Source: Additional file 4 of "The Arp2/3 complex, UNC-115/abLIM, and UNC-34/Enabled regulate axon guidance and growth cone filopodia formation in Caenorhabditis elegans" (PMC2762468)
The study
The authors use C. elegans mutants in genes for actin-modulating proteins (Arp2/3 complex subunits, UNC-115/abLIM, UNC-34/Enabled) and examine axon guidance and the shape and behaviour of growth cones in living animals.

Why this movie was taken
It is one of four time-lapse movies of VD motor axon growth cones, one each for wild type, arx-7, unc-115 and unc-34. This one is the unc-34(e951) loss-of-function mutant; UNC-34 is the worm Enabled protein. The animal is an early L2 larva, anaesthetised with muscimol on an agarose pad. Green is GFP from the unc-25::gfp transgene, which labels the VD/DD motor neurons and their axons. VD growth cones were filmed as they migrated between the ventral and dorsal muscle quadrants. Wide-field fluorescence, single panel, one image every 120 s for 54 min; the clock in minutes is printed at the top. Scale bar (first frame) 5 µm. Orientation is not stated for this movie.

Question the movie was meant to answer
How do the shape, thin protrusions and position of a VD growth cone change over time in an unc-34 mutant?

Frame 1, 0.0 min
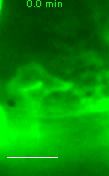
A VD motor neuron is sending its axon from the ventral nerve cord toward the dorsal cord, led by a growth cone that crosses the lateral body wall between the muscle quadrants. GFP from unc-25::gfp fills these GABAergic neurons, so it reports cell shape rather than actin itself. In growth cones generally, branched actin drives broad, sheet-like protrusion and bundled actin drives filopodia, while adhesion and guidance cues such as UNC-6/netrin turn protrusion into directed advance. Enabled proteins favour filament elongation at barbed ends and often support filopodia. The movie asks what protrusion and advance remain without normal UNC-34.

At the start, the growth cone is spread sideways, about 6 µm across, with a faint, rounded, arched margin on the side away from the strong fluorescence. That fluorescence probably comes from the ventral cord and its cell bodies, and a faint stalk leading back to it is probably the axon, so dorsal is likely ahead of the arch. The cone tapers into one pointed lateral extension with a bright end, and a bright ridge inside probably marks thicker cytoplasm. No long, thin filopodium is clear on the leading margin, though wide-field haze could hide one. Whether the cone is advancing or stalled cannot yet be told.

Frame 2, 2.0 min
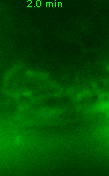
The growth cone keeps its broad, sheet-like form but seems to redistribute its cytoplasm. The arched margin persists, and a short, thick bar of GFP now lies along its shoulder, about 2 µm long. The bright-ended lateral extension is no longer distinct, and the inner ridge is reduced to a small spot near the base. The extension may have been withdrawn or folded into the bar, as local actin assembly and retraction can reshape a cone within two minutes. However, the whole field dimmed, so a change of exposure or focus could also hide a thin process, and the fading does not mean GFP was lost.

The arch lies about 1.5 µm farther to one side, and the probable axon stalk and a bright spot near its base have shifted the same way, so this is probably movement of the animal rather than migration. The leading margin shows no clear dorsal advance, and no long filopodium is resolved.

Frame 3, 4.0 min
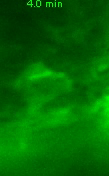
The growth cone remains spread and active, gathering cytoplasm along its distal shoulder while its leading margin begins to move away from the ventral side. The short GFP bar is now a sharper ridge about 3 µm long, running sideways toward one flank, and a low, blunt dome of fainter GFP lies just beyond it. This is probably a thick fold or rib with a thin lamella in front, built by local actin assembly that persists without normal UNC-34. A cytoplasmic marker cannot show whether the ridge holds bundled actin, and part of its gain reflects the brighter, differently focused field.

The opposite flank has drawn in toward the ridge, but the bright spot near the base has moved the same way, so some of this is the animal shifting back. Since a ridge with a lateral arm is visible again, the withdrawal suggested at 2 min may have been a loss of focus. No long filopodium is resolved. The leading margin stands at nearly the same level, but a bright ventral spot in line with the axon, probably where it leaves the ventral cord, has dropped, so tip and spot are about 0.7 µm farther apart (7.5 to 8.1 µm). This is probably a small dorsal advance, although rolling of the animal could add to it.

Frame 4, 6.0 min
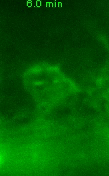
The growth cone reshapes its margin and probably carries it dorsally, while one flank protrudes most. That flank, where the lateral arm lay, slopes ventrally to a blunt point roughly 0.7 µm beyond its previous limit, while the faint opposite skirt is now a compact, rounded edge. Local actin assembly with retraction elsewhere could produce this asymmetry. The point is broad-based and continuous with the cone body, so it is not a clear filopodium.

The distal ridge has given way to a brighter, broken rim around a dim pocket, with a short bar behind it. GFP-filled cytoplasm is probably thicker at the rim and bar and thin between them, but the ridge could have moved outward to the rim or been left behind as the bar. Changed focus and background could account for some of this. The distal edge stands at almost the same level, but the ventral spot has dropped again, so the tip is now about 9.1 µm from it, 1 µm more than at 4 min. The animal slid ventrally while the margin held its place, which hides the advance; rolling of the animal may exaggerate it.

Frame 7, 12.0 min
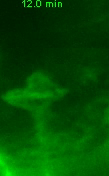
The growth cone reorganizes into a broad transverse sheet on a narrow axon. Its formerly wide, funnel-shaped rear draws in step by step to a slender stalk, as though retraction and consolidation behind the cone were turning its base into axon shaft.

Protrusion has also switched sides. The flank that was rounded at 6 min lengthens steadily into a pointed arm, probably by nearly 2 µm relative to the stalk, while the other flank keeps a shorter point. Both arms are broad-based, so local protrusion persists without normal UNC-34, but no long filopodium is resolved.

The GFP ridge strengthens by 8 min and then runs across the cone, while a rounded lobe with a thin pocket grows beyond it by 10 min. This favours a thick rib left behind as fresh lamella forms dorsally. The tip sits lower in the field, but the ventral fluorescence dropped too. Relative to it, the tip may have gained about 1 µm, mostly by 10 min, so any dorsal advance is tentative.

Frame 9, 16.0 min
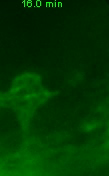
The growth cone keeps protruding mostly sideways, with no resolved dorsal gain. Its dorsal lobe broadens and leans toward the flank with the shorter point by 14 min, then partly recentres, while its height above the ridge stays nearly constant. Cone and stalk move together by 16 min, so that displacement is probably the animal's.

The shorter point lengthens modestly from frame to frame and becomes slender. It is now the best candidate for a short filopodium, which would mean thin protrusion can persist without normal UNC-34. The opposite arm leaves the field, so its length is unknown.

The ridge thins, then breaks into short bars, and a single pocket in the lobe becomes several. The cytoplasm is probably thinning between ribs as the lamella reorganizes, although focus contributes. The rear widens again into a funnel, so the narrowing I read at 12 min as consolidation into axon shaft was at least partly reversible.

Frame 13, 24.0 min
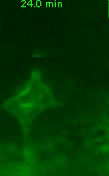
The growth cone now redirects protrusion from its flanks to its dorsal side. Its rounded dome persists to 20 min, then within one frame narrows to a peak, and by 24 min the peak is a short, thick process with a knobbed tip. The tip's height above the transverse rib has grown by about 1 µm, some 40%, mostly between 20 and 22 min. This extension is free of the animal's drift, because tip and rib belong to the same cone, but the rear has not followed, so the whole cone has not clearly advanced.

One lateral arm, which ran out of view through 20 min, now ends beside the cone and is about 1 µm shorter than its visible part at 18 min, so it has probably retracted; the opposite slender point persists but is fainter. The transverse rib strengthens by 20 min, then shrinks to a short bar, while the shoulder rib comes to curve toward the new process. Probably cytoplasm, and perhaps actin support, is being redirected dorsally. A blunt process can therefore form without normal UNC-34, but it is not a clear filopodium. The flat-edged streak beyond the tip is probably an image-edge artefact, not a detached tip.

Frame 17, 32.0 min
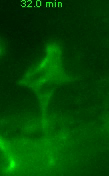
The growth cone turns its new dorsal process into a broad lobe and keeps the ground it gained, but adds little more. The knobbed tip sharpens to a point at 26 min, then becomes a thick, nearly square-ended lobe by 28 min and stays so. Wider actin-driven protrusion probably fills in beside the first extension; the blunt end could mean a stalled front, perhaps at a boundary, though haze might hide finer protrusions. The tip gains little height above the transverse rib. The ventral spot returns to view at 28 min, with the tip about 11.2 µm from it, 1 µm more than at 14 min, and about 11.5 µm by 32 min. The earlier dorsal extension has thus been retained, while most of the present climb is the animal moving. The rib is still about 8 µm from the spot, as at 14 min, so the leading edge has moved ahead without the cone body.

The transverse rib brightens at 26 min, lengthens and tilts by 28 min, then fades to a remnant flanked by dim pockets, while the shoulder rib persists beside the lobe. Cytoplasm is probably thinning at the rear as the dorsal side stays filled. The lateral arms persist and change shape, one broadening before tapering again. Thus, broad protrusion continues without normal UNC-34, but no long filopodium is clear.

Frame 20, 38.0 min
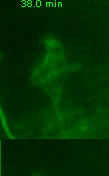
The growth cone withdraws one lateral arm and reshapes its dorsal tip, while its opposite arm becomes more finger-like. The pointed arm on the shoulder-rib side blunts by 34 min and is a rounded flank by 36 min, consistent with local actin retraction. The other arm loses its broad triangular base and ends as a short, blunt finger. Narrow protrusion therefore seems possible without normal UNC-34, but GFP cannot show whether this finger contains bundled actin.

The square-ended dorsal lobe swells into a thick cap at 36 min, then leans toward the withdrawing side at 38 min, with a thin pocket beside it. This suggests the front is still exploring sideways rather than frozen. The tip and a ventral spot rise by similar amounts, so net dorsal advance is not evident. The stalk tilts as its base shifts sideways, probably through movement of the animal. The shoulder rib also fades, but the whole field dims at 38 min, so this need not mean rib disassembly.

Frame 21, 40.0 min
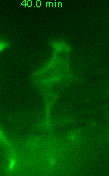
The growth cone spreads its dorsal end sideways while its finger-like lateral arm fades into a broad taper, so protrusion is again redistributed rather than turned into clear advance. The cap that leaned one way at 38 min now juts to both sides as a flat, anvil-like head, with a thin pocket walled by two GFP-filled struts behind it. Dorsally migrating growth cones in C. elegans stall and form anvil shapes at muscle borders and longitudinal nerve tracts (PMC11888602), and the wild-type cone filmed alongside flattens at the edge of the dorsal muscle. A barrier is possible here, but none is visible. The head stands no higher above the transverse rib.

The finger becomes a faint, broad taper, but a trace still ends about as far out as before while the flank at its base has widened. It may have thinned, left focus or been partly absorbed by the flank; withdrawal is not shown. The opposite rounded flank is pointed again and its shoulder rib is clear, so the rib's fading at 38 min was probably focus or dimming. The stalk now tilts the opposite way and the ventral structures shift; the tip is about 11.8 µm from the ventral spot, within 0.3 µm of its distance at 36 min, so the animal moved more than the cone. Broad protrusion persists without normal UNC-34, and no long filopodium is resolved.

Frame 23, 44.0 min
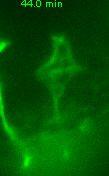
The growth cone sharpens and refills the lateral arm that had faded and narrows its dorsal head, again trading protrusion between regions rather than clearly advancing. By 42 min the faint taper opposite the shoulder rib is a slender point, and by 44 min it is brighter, thicker at its base and continuous with the transverse rib. Its reach changes little, so this is mainly cytoplasm entering a process that probably never fully withdrew, with better focus perhaps contributing; actin assembly may also sharpen it. Its thin stage is about half a micrometre wide, a width at which projections on these cones are scored as filopodia (PMC4302909). Such protrusion may therefore not require normal UNC-34, though GFP cannot show bundled actin.

The anvil-like head loses its corner on that same flank by 42 min and ends about a quarter narrower. The pocket behind it becomes taller, walled by two struts, so the lamella there is probably thinning between ribs. The head stands no higher above the transverse rib, and the tip stays about 11.5 µm from the ventral spot.

The neighbouring process near the ventral cord has not grown; it shifts into view with its bright base. The line joining its base to the ventral spot turns by about 15° at 42 min and partly back by 44 min with unchanged spacing, so the animal is rotating in the plane of view.

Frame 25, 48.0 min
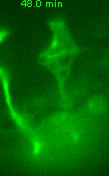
The growth cone again redistributes cytoplasm within an almost unchanged outline, without resolved dorsal advance. At 46 min the dorsal pocket is wide between its two struts and the transverse rib is faint and broken. By 48 min the pocket has filled with GFP and the rib runs as a continuous, tilted band from flank to flank. The lamella has probably thickened again, so its thinning at 44 min was reversible, although focus and brighter haze may contribute. The shoulder rib condenses into a short bar, and small dim pockets sit behind the transverse rib.

The arm opposite the shoulder rib extends slightly as a thin, faint point at 46 min, then looks blunter with only a faint wisp beyond it; this suggests brief, filopodium-like protrusion without normal UNC-34. The opposite flank rounds up, then becomes two short prongs around a dim gap.

The head stands no higher above the rib. Cone, ventral spots and neighbouring process all shift dorsally by 48 min, so the apparent climb is probably the animal moving.

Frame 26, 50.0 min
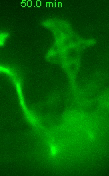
The growth cone now pushes out from two flanks at once, again without resolved dorsal advance. The whole scene shifts sideways and rotates slightly, with ventral spots and the neighbouring process moving with it, so the animal moved. After allowing for that movement, the head's corner on the shoulder-rib side still lies about 0.9 µm farther out, so it really extended. The head is now about half as wide again, 2.5 µm instead of 1.7 µm, and hooked, resembling half of the 40 min anvil, which again suggests lateral spreading at a stalled front.

The opposite arm becomes a blunt, GFP-filled finger ending about where the faint wisp at 48 min would lie after the shift. Thus a thin process probably formed first and cytoplasm then filled it, as at 44 min. Finger-like protrusion seems possible without normal UNC-34, though GFP cannot show bundled actin.

The transverse band breaks into a mesh of struts around dim pockets, and the two-pronged flank becomes a compact lobe. The interior is probably thinning again, but the cone is also dimmer, so focus may contribute.

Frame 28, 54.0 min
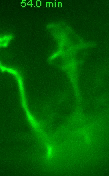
The growth cone again exchanges protrusion between regions and ends the movie without further clear dorsal advance. The compact lobe on the shoulder-rib flank lengthens into a finger by 52 min, relative to the stalk. By 54 min the finger is slightly shorter but narrow and bright, continuous with the shoulder rib. Meanwhile the hooked head narrows, then partly widens again, and the opposite arm keeps nearly the same reach while thinning. Local assembly and retraction probably remain coupled to cytoplasm moving in and out of each process. The neighbouring axon and stalk sharpen too, so some thinning is better focus.

The clear pockets of 50 min fade at 52 min, and a faint web later spans head and arm, suggesting thin lamella between thicker struts. Over 54 min, broad and short finger-like protrusion clearly persists without normal UNC-34. Wild-type filopodia on these cones average only about 1 µm (PMC4302909), so short processes here can count as filopodia, but none of several micrometres was resolved. The leading edge gained about 4 µm on the ventral spot by about 30 min and very little since. A single mutant cone cannot show whether losing UNC-34 causes the later stall.

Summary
The VD growth cone explores the lateral body wall through cycles of protrusion and retraction, presumably driven by actin, while a stalk of axon links it to the ventral side. Cytoplasmic GFP reports its shape and thickness, not actin. From 0 to 6 min it is a broad, arched sheet with few distinct processes. By 12 min its funnel-like rear narrows to a stalk and it spreads sideways, but the rear widens again by 16 min. Between 20 and 24 min a dorsal process emerges and becomes a square-ended lobe by 28–32 min. From 34 min onward protrusion is traded between regions: one flank retracts, the head flattens into an anvil at 40 min, and the opposite arm thins, fades and refills without clearly withdrawing. Ribs and thin pockets form and refill. At 54 min short fingers extend from both flanks. The animal slides and rotates, so position must be read against ventral landmarks. Against them the leading edge does advance, but in the first half of the movie only; later protrusion is mostly sideways.

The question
Shape is clear: the cone changes from an arch (0–6 min) to a tall, stalked cone with lateral arms (32, 44 min), then to a forked form (54 min). Thin protrusions are few and short: points and fingers appear, notably at 16, 38, 42–44 and 50–54 min, and are often broad-based. Wild-type VD filopodia average about 1 µm and last about 5 min (PMC4302909), so some of these could be filopodia; what is missing is a long one like the roughly 4 µm lateral filopodium in the wild-type movie. Position: the tip moves from about 7.5 to 10.2 µm from the ventral spot between 2 and 10 min, and reaches about 11.5 µm by 32 min, then stays within about 0.5 µm. Rolling of the animal may inflate the early part, but the tip also gains on a tissue band near the ventral side. The transverse rib stays about 8 µm from the spot from 8 to 48 min, so after 8 min the front extends while the cone body stays put. One mutant cone cannot show that losing UNC-34 causes these features.

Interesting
First, the front advances without its body. In the wild-type movie the leading edge covers about 3 µm in 12 min (14–26 min), leaving a thin axon behind; here the front gains about 2 µm after 8 min and the rib stays. Poor coupling of protrusion to traction could explain it, but so could normal variation in pausing. I am fairly sure of the movement, not of the cause. Tracking many cones against fixed body landmarks would test it.

Second, processes may extend thin and then fill with cytoplasm (42–44 and 48–50 min), and protrusion often switches regions: one flank lengthens as the other shortens by 12 min, and dorsal growth accompanies lateral retraction by 24 min. Filling is uncertain because focus varies; competition for actin or membrane is a guess. An actin reporter with a membrane marker at intervals of seconds would test both.

Third, the head turns square-ended (28–32 min) and then anvil-like (40 min) as advance stops. Growth cones in this animal stall as anvils at muscle borders and nerve tracts (PMC11888602), and the wild-type cone flattens at the dorsal muscle edge. This cone may have met such a barrier, but none is visible. Labelling muscle and basement membrane, with confocal imaging, would decide.

